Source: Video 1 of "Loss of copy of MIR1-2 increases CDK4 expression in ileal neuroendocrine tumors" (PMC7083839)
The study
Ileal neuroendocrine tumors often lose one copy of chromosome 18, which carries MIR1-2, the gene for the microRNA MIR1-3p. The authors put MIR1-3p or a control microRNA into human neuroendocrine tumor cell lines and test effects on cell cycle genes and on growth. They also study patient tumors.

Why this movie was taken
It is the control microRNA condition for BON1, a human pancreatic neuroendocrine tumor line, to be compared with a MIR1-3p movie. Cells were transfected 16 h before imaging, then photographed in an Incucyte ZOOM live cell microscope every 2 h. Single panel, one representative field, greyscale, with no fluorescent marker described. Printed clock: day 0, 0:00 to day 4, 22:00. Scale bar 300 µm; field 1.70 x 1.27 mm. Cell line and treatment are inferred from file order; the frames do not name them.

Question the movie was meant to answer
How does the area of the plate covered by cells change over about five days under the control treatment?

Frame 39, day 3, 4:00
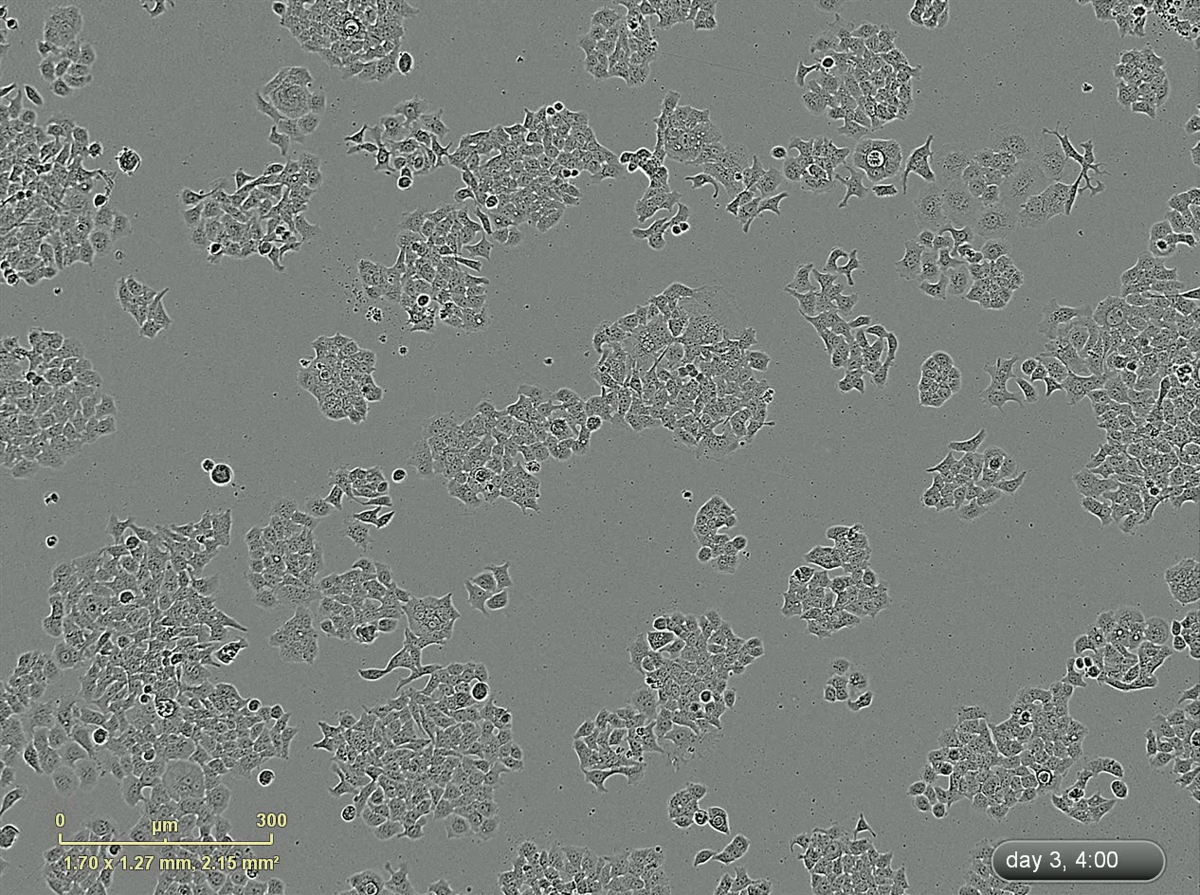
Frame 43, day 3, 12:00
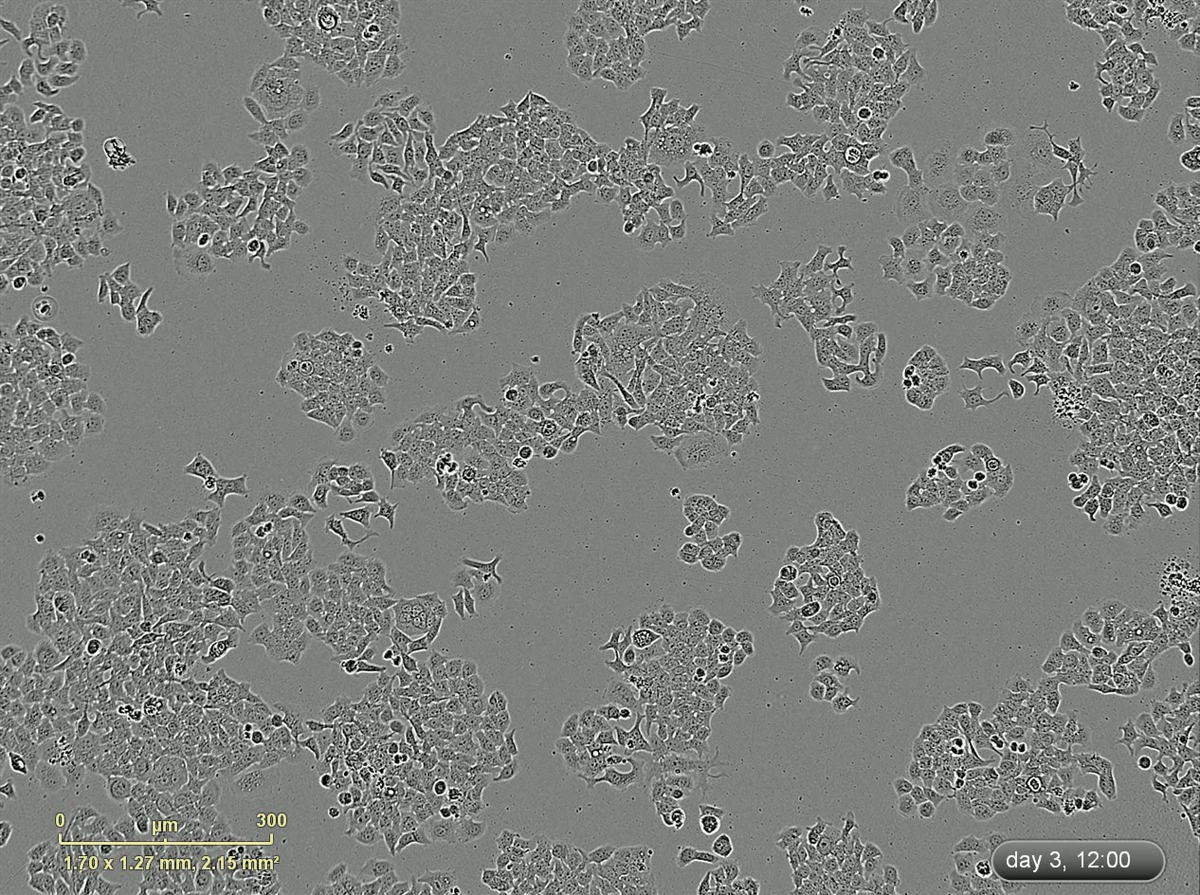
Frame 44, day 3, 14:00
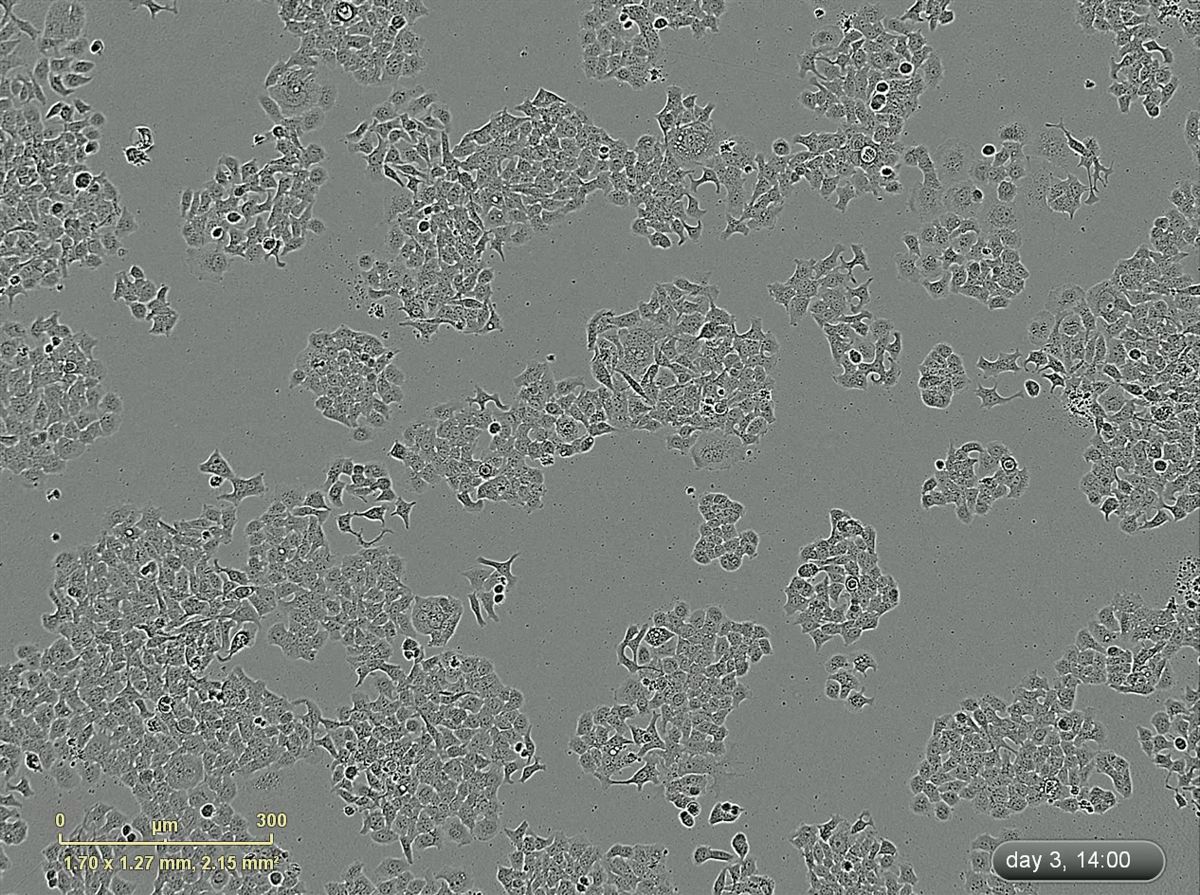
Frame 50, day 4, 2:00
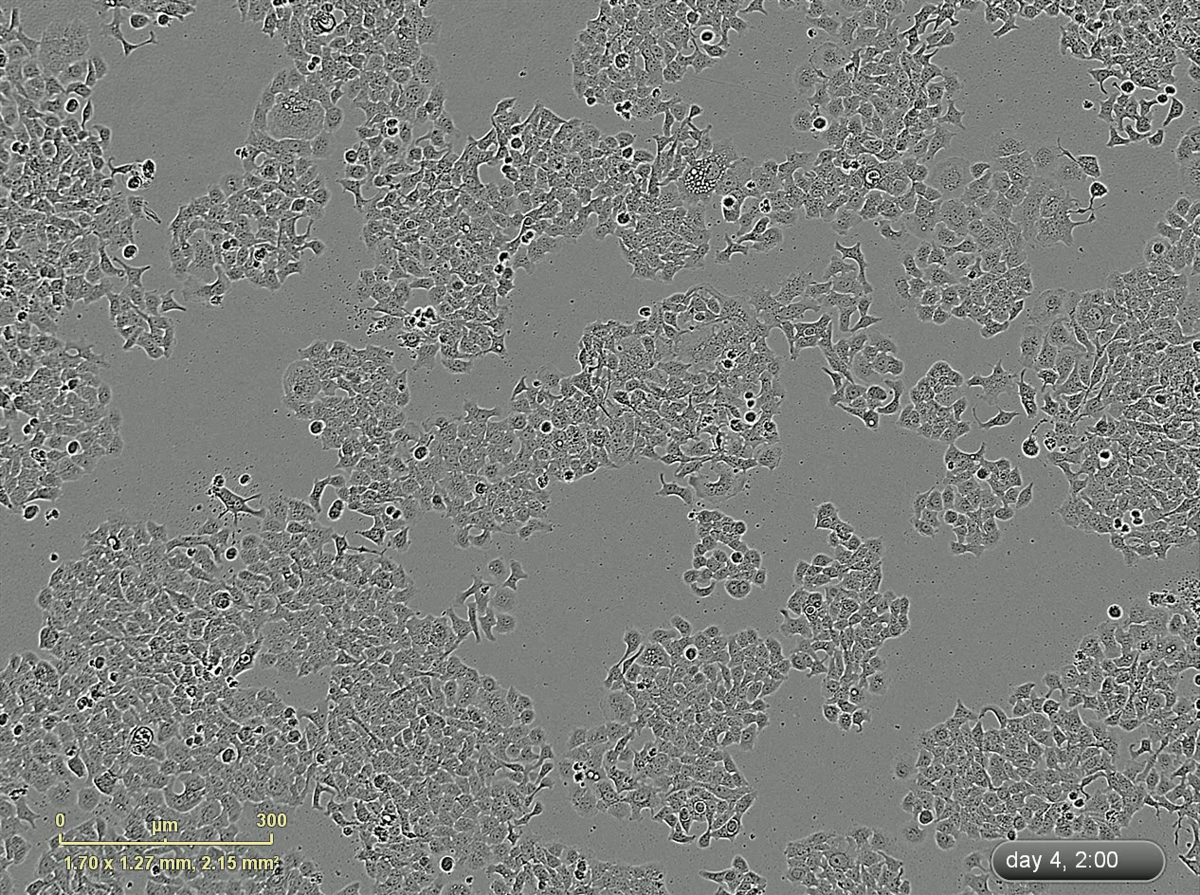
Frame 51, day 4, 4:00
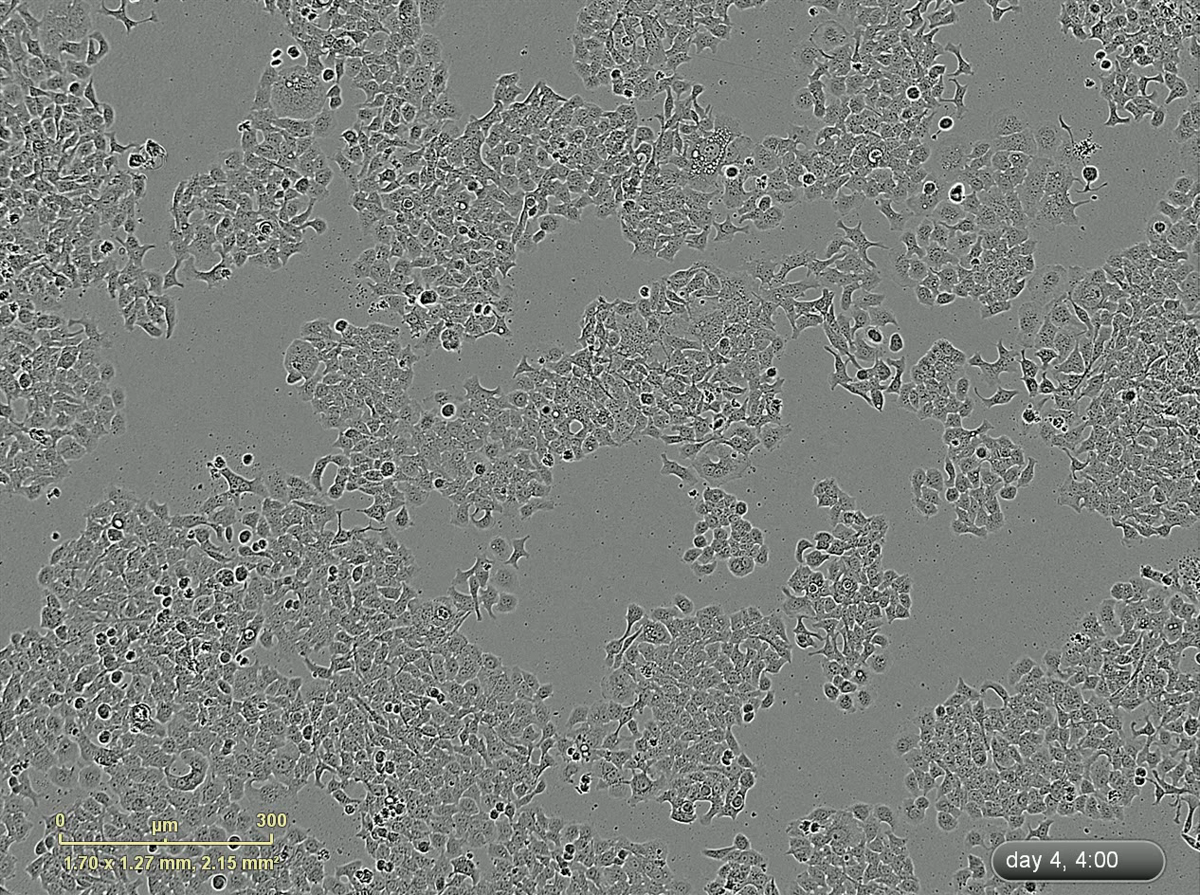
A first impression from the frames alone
A giant cell with several nucleus-like bodies gives way to many bright bodies, and smaller flat cells occupy its site within 2 h. Frames 43 and 44 show an unusually broad flat cell with several round inner bodies. At frame 48 its site holds a cluster of bright bodies, and at frame 49 flat smaller cells are there. The simplest reading is mitotic failure and death, with neighbours closing the space quickly. The alternative is that a multinucleate cell divided into several viable smaller cells, as has been proposed for some polyploid tumor cells. With a 2 h interval the frames cannot say which. If progeny survived, giant cells would be a source of new clones and not only dead ends.

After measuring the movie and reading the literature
Giant tumor cell collapses, broad cell returns
One giant tumor cell with about six nucleus-like bodies was replaced in a single picture by a ragged dark mass, and two hours later two flat grainy bodies lay in its place, followed by a broad flat expanse; the pictures cannot tell a failed division from death, and they do not show lasting small offspring.

The first reader saw a giant cell give way to bright bodies and then to smaller flat cells. This is one event in one movie. Without a chromatin or membrane label, and at 2 h spacing, neither division nor death of this cell can be tested directly.

What is seen: a giant of about 2,100 um2 with roughly six round bodies from frame 40 to 47. At frame 48 alone there is a ragged, finger-edged mass. The largest high-contrast patch at the site goes from 74 to 920 and back to 117 pixels in three frames. At frame 49 two grainy bodies of about 800 um2 lie side by side. By frames 54 to 57 a broad, multi-bodied flat expanse covers the site with no boundary that I can see. No small offspring could be followed.

What speaks against over-reading: thirteen larger high-contrast patches occur in neighbouring frames, some at repeated sites. The smooth look of the giant's footprint at frame 48 is no proof that the cell had left it, because the intact giant measured the same at frame 42. The line between the two bodies may still be there at frames 50 and 51.

Comparators point both ways. Of three other giants looked at in this movie, two stayed flat and one became a smooth 35 um sphere at frame 47, with its site flat and grainy one frame later. So giants can apparently round and re-spread between frames, but smoothly. The only other ragged collapse, in Video 2 (BON1 with MIR1-3p), looks like death: a granular body seems to stay for most of the rest of that movie. No such remains stay at the site here, although a corpse that floated off was not ruled out.

I lean to a failed, blebbing division with re-spreading (about 40 %), barely ahead of death with neighbours closing in (about 35 %). Surviving small offspring (15 %) and a passing debris clump (10 %) are less likely. Mitosis, failed cytokinesis and identity of the later broad cell are inferred.

The source paper uses these movies for confluence only. The nearest work is PMC8334289, irradiated giant cells filmed on the same instrument at the same interval, with death and release of small cells. Repeated failed division of polyploid cells (PMC11711630), endomitosis (PMC9957731) and multi-daughter division followed by fusion (PMC10858565) are also described. What remains is at most one unlabelled example in BON1 cells, and its outcome is undecided.

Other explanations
(1) Death with neighbours closing the gap, about 35 %. FOR: the 1 comparable ragged collapse (Video 2, f38) has a very similar look and appears to be death. AGAINST: there a granular body appears to persist with scattered particles for most of the remaining 40 h or so (the window's high-contrast fraction rises from about 5-6 % before to 7.6-16 % after, a check, other debris contributing), whereas here nothing comparable is at the site 2 h later. A corpse may have floated off; not tested. (2) Division into several small cells that survive, about 15 %. FOR: two bodies of about 800 um2 with a line between them at f49, perhaps still there at f50-51. AGAINST: no boundary visible by f54 and 0 small progeny followed. In Video 2, flat cells lie at the site from f38, but small cells were already beside that giant before, so they cannot be called its products. (3) A drifting clump of debris lying on the giant for one frame, about 10 %. FOR: single-frame duration; s.d. in the footprint is within the intact giant's own range (18.7 against 18.0 at f42). AGAINST: inner bodies not visible in the uncovered part at f48, and the grainy two-body state at f49 differs from f47. Defocus or registration error cannot make the mass: surrounding cells are not changed in the same way and local shift is at most 0.5 px.

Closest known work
Nearest: PMC8334289 (opened at passages): irradiated 4T1 polyploid giant cells on the same Incucyte ZOOM at 2 h for 5 days; most die, some give off small cells that form colonies. Same instrument, interval and question; differs in irradiation, line and proof of progeny. PMC11711630 (opened at passages): hyper-polyploid C33A and CaSki cells after Aurora B inhibition re-enter mitosis and fail division (about 40 % after washout), a small fraction divides multipolarly, no lasting proliferation. Same as my reading; differs in drug and 30 min imaging. PMC9957731 (opened at passages): labelled ovarian giant cells undergo multipolar or restitution endomitosis without cytokinesis, with chromatin evidence lacking here. PMC6721694 (opened at passages): mitotic slippage, cytokinesis failure (0.3-0.4 % in controls), fusion, multipolar division. PMC10858565 (opened at passages): describes multi-daughter division followed by fusion of daughters. Left as new: at most one unlabelled example in untreated-by-drug (control microRNA) BON1 cells; two searches returned no paper on giant cells in BON1 or QGP1.

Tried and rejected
Saturated-pixel cluster detector: no hits in this movie, so uninformative. 75 px-window contrast null: event not distinctive in crowded frames. Footprint s.d. as proof that the giant left: rejected, since the intact giant reached the same value at f42. Furrow regression from the f49 line: not proven. Jagged debris near (383,790), f41-52, as a repeat: long-lasting debris in a crowded colony, not a traceable giant. Debris near (129,156), f40-46: a small cell breaking up and remaining as debris. Ring detector in other movies: returns many ordinary rounded cells, not used for rates.

